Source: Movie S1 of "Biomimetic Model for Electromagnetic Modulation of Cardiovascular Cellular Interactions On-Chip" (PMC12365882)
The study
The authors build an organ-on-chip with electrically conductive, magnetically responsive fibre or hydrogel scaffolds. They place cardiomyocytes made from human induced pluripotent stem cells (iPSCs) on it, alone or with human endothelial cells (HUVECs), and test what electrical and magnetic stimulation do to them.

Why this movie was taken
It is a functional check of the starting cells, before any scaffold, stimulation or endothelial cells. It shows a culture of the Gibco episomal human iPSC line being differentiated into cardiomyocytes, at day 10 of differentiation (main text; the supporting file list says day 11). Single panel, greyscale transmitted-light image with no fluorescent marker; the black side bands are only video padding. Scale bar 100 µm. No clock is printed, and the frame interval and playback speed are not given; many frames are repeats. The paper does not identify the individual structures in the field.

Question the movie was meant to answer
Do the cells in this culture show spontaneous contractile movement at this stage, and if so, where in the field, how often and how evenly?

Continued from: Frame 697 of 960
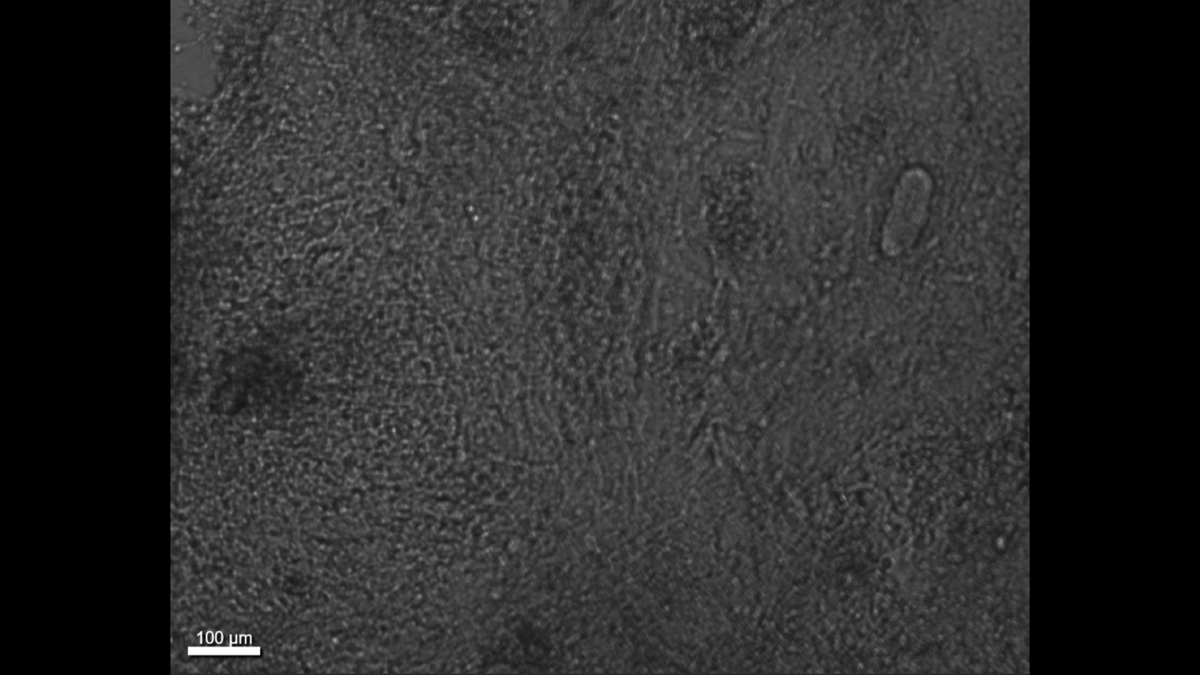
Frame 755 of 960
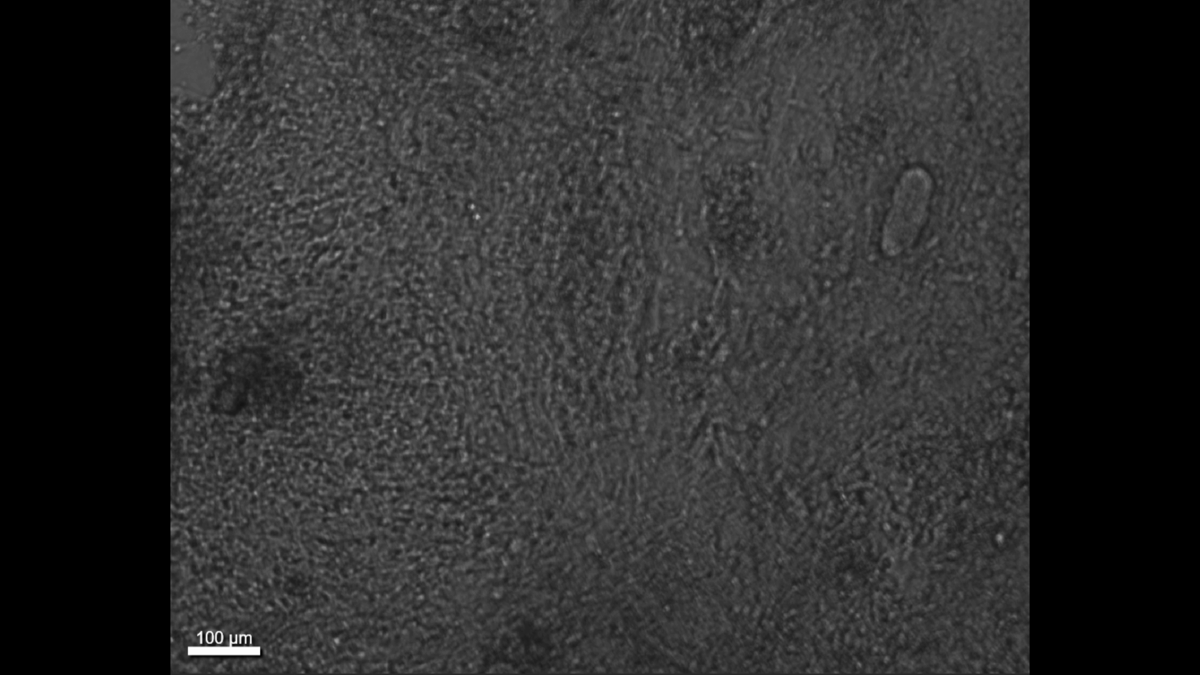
The sheet peaks for the fifth time and relaxes. It tightens until about frame 722, begins to let go at about 727, and by 755 the granules are home. The rounded cell is still nearly 2 µm, the streaming cells over 2 µm and the margin of the bare patch about 2 µm from rest. The dark lobe of the thick patch has regained its outline, and the bright body near the opposite margin has about 1.5 µm left. Peak displacements match the earlier ones to within a few tenths of a micrometre.

If this is relaxation, cardiomyocytes are probably clearing calcium through SERCA and the sodium–calcium exchanger, which frees myosin so that stretched neighbours and matrix recoil. Calcium is not measured. The unvarying amplitude would normally suggest stores refilling fully between beats, but it is equally what replayed beats would show. Cells around the bare patch have again been drawn inward and released without the gap widening, so they stay attached under this load.

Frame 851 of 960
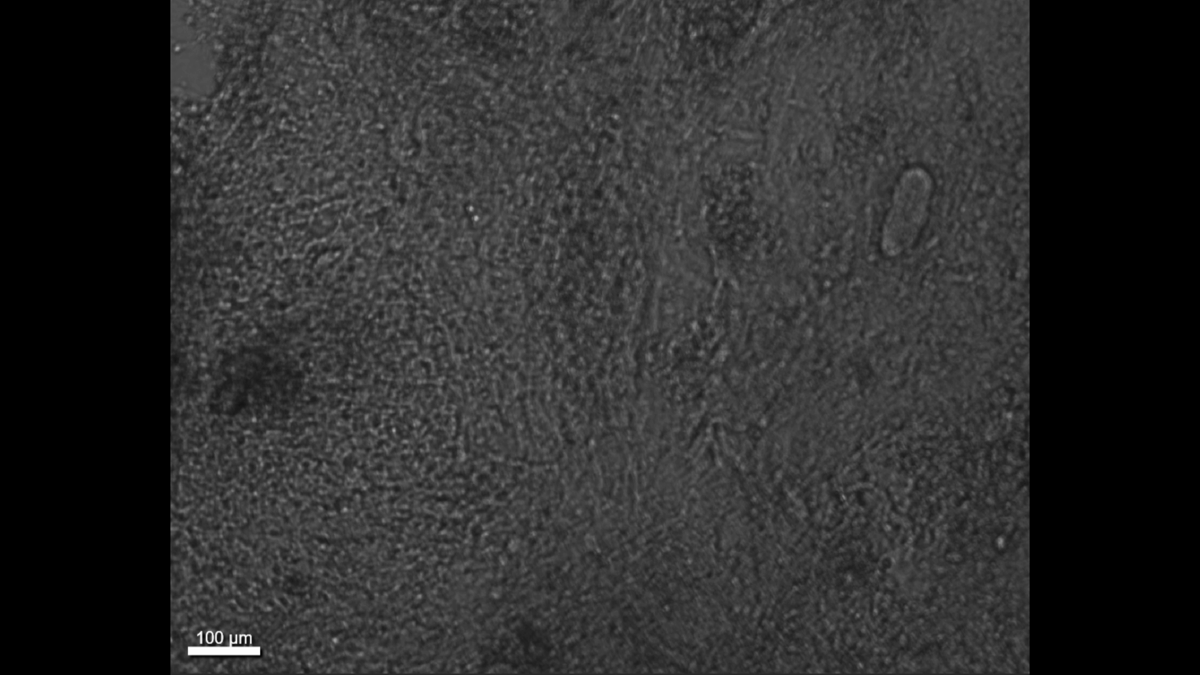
The sheet finishes its fifth relaxation, rests, and begins a sixth contraction. It is still by about frame 785. A slight shift below the thick patch at 833 comes just ahead of general movement at 839, as before the second and fourth beats. By 851 the granules have moved nearly 3 µm, the rounded cell over 4 µm and the streaming cells over 5 µm. The dark lobe softens, and the bright body near the opposite margin is 7 µm out in the other direction. The oval body and central forks move only about 1 µm or less.

A small bright spot at the upper end of the streaming region moves about 5 µm obliquely toward the cobblestone tissue, and cells lower in that region also move toward it from the other side. Movement from both sides toward the same ground supports local shortening there. The alternation of two beat versions has now held for all six beats, which strengthens the suspicion of replay.

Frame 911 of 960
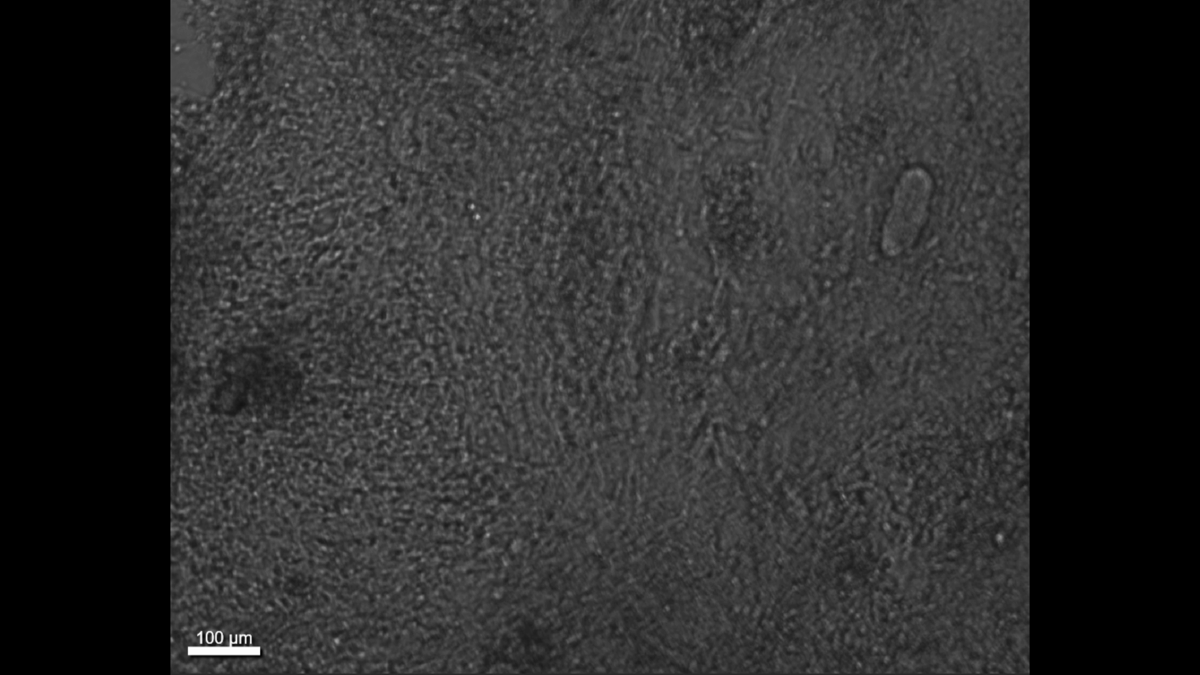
The sheet passes its sixth peak and relaxes, completing another spontaneous contraction without external pacing. Shortening continues from frame 851 to about 877, and release starts at about 887. By 911 the granules and the bright spot above the streaming cells are home, the rounded cell and the bright body near the opposite margin are about 1 µm short, and the streaming cells about 1.6 µm short. The dark lobe has its outline back.

Every excursion returns to nearly the same shape, which argues against detachment or migration during the filmed beats and fits cardiomyocytes whose myosin is released as calcium is cleared, letting strained neighbours recoil. The cobblestone side and the opposite margin again start and release together while moving apart from each other. Two contractile areas sharing one excitation fit this best, perhaps linked around or through the quiet strip; fibroblasts, for example, can connect cardiomyocytes electrically (PMC3123623). The link itself is not visible here.

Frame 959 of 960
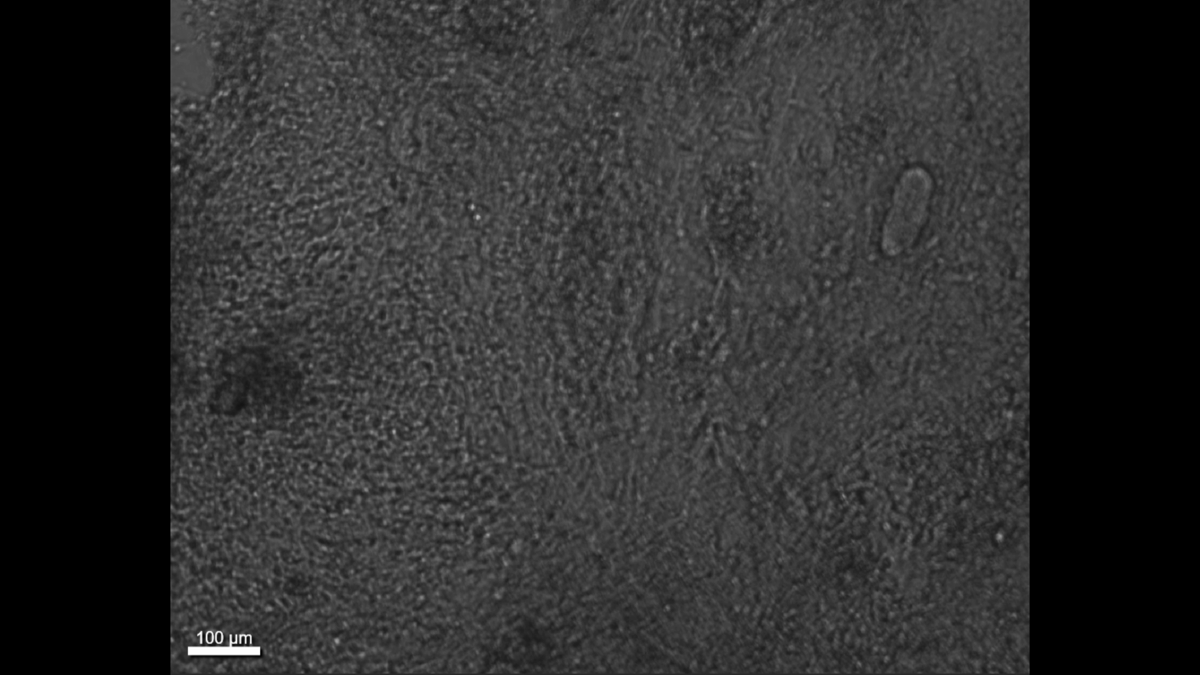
The sheet finishes relaxing and rests. The streaming cells and the rounded cell cover their last 1–2 µm by about frame 940, and by the end every followed structure lies within about 0.7 µm of rest. Near 949 the tissue below the thick patch shifts by about 0.4 µm, much like the slight shifts before beats two, four and six, but no contraction follows before the movie ends. If this is diastole, calcium is probably low. Since onsets have been about 145–170 frames apart, the next would fall after the end, so this quiet does not mean beating has stopped.

Looking back, the culture contracts six times on screen. The cobblestone and streaming tissue converges on itself by 3–7 µm while a patch at the opposite margin moves about 8 µm outward, and the region between shifts about 1 µm. This is good evidence of spontaneous beating. The near-identical alternate beats suggest only two may be distinct, so the rate and its steadiness remain unknown.

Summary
The iPSC-derived sheet behaves like young heart muscle that excites itself. In such cells generally, pacemaker currents and calcium cycling bring the membrane to threshold, calcium lets myosin shorten the sarcomeres, and calcium removal allows elastic recoil. None of these steps is measured here, but the motion fits them. After an initial still period, probably a pause in playback, the sheet contracts six times. Movement starts near frames 49, 197, 367, 517, 685 and 839, peaks near 95, 243, 411, 560, 722 and 877, and is over about 100 frames after each start. Each beat is a smooth twitch with a brief peak, not a switch between two held shapes. Cobblestone and streaming cells move about 3–7 µm and converge on the ground between the thick dark patch and the streaming region, which shrinks by a few per cent in area, while cells around the bare patch are drawn inward. A patch at the opposite margin moves about 8 µm the other way. The oval body and the tissue around it shift only about 1 µm. By frame 959 the sheet is back to within about 0.7 µm of rest, with no lasting migration or detachment.

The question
The movie answers partly. Yes, the culture shows spontaneous, repeated movement consistent with cardiomyocyte beating: compare frames 45 and 329 (relaxed) with 95 and 411 (shortened). Inward convergence, and the long wait in the other shape, identify the shortened state. Movement fills the cobblestone and streaming tissue and a smaller patch at the opposite margin, with a quiet region between, so it is spatially uneven. How often and how evenly in time cannot be settled. Starts are about 145–170 movie frames apart, but the frame interval is unknown. Alternate beats match in fine detail: the oval body's sub-micrometre motion recurs best at a spacing of about 318 frames, two beats, and a slight shift comes just before beats two, four and six only. Replay of a two-beat clip is the likeliest reason, so perhaps only two beats are distinct and the rhythm and constant amplitude are not independent evidence. True alternation of the muscle is less likely but not excluded. Motion does not identify which cells generate force.

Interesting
The two moving regions start within the same image in every beat, yet move apart, with little motion between. A direct pull from the cobblestone tissue should draw the far patch toward it, so a second contractile area at or beyond that margin, sharing the same excitation, is more likely. I am confident of the timing and directions, moderately of the interpretation. Calcium or voltage imaging, with blebbistatin to stop contraction and carbenoxolone to reduce coupling, would test it.

Release is uneven: the granules are home while the streaming cells still have 1.5–3 µm to go, and the far patch deforms faster than it lets go. Regional differences in calcium clearance, or in the stiffness and load of attached tissue, could explain this. I am confident of the order, not of its cause. Calcium imaging with traction microscopy, then troponin T staining of the same field, would separate them.

The oval body, about 125 µm long, moves less than 1 µm in any beat. It may be a fluid-filled vesicle or a non-cardiac aggregate, or may simply lie on quiet tissue. I am confident that it does not visibly contract, but its identity is a guess. Focus stacks and staining for nuclei, troponin T and epithelial markers would tell.

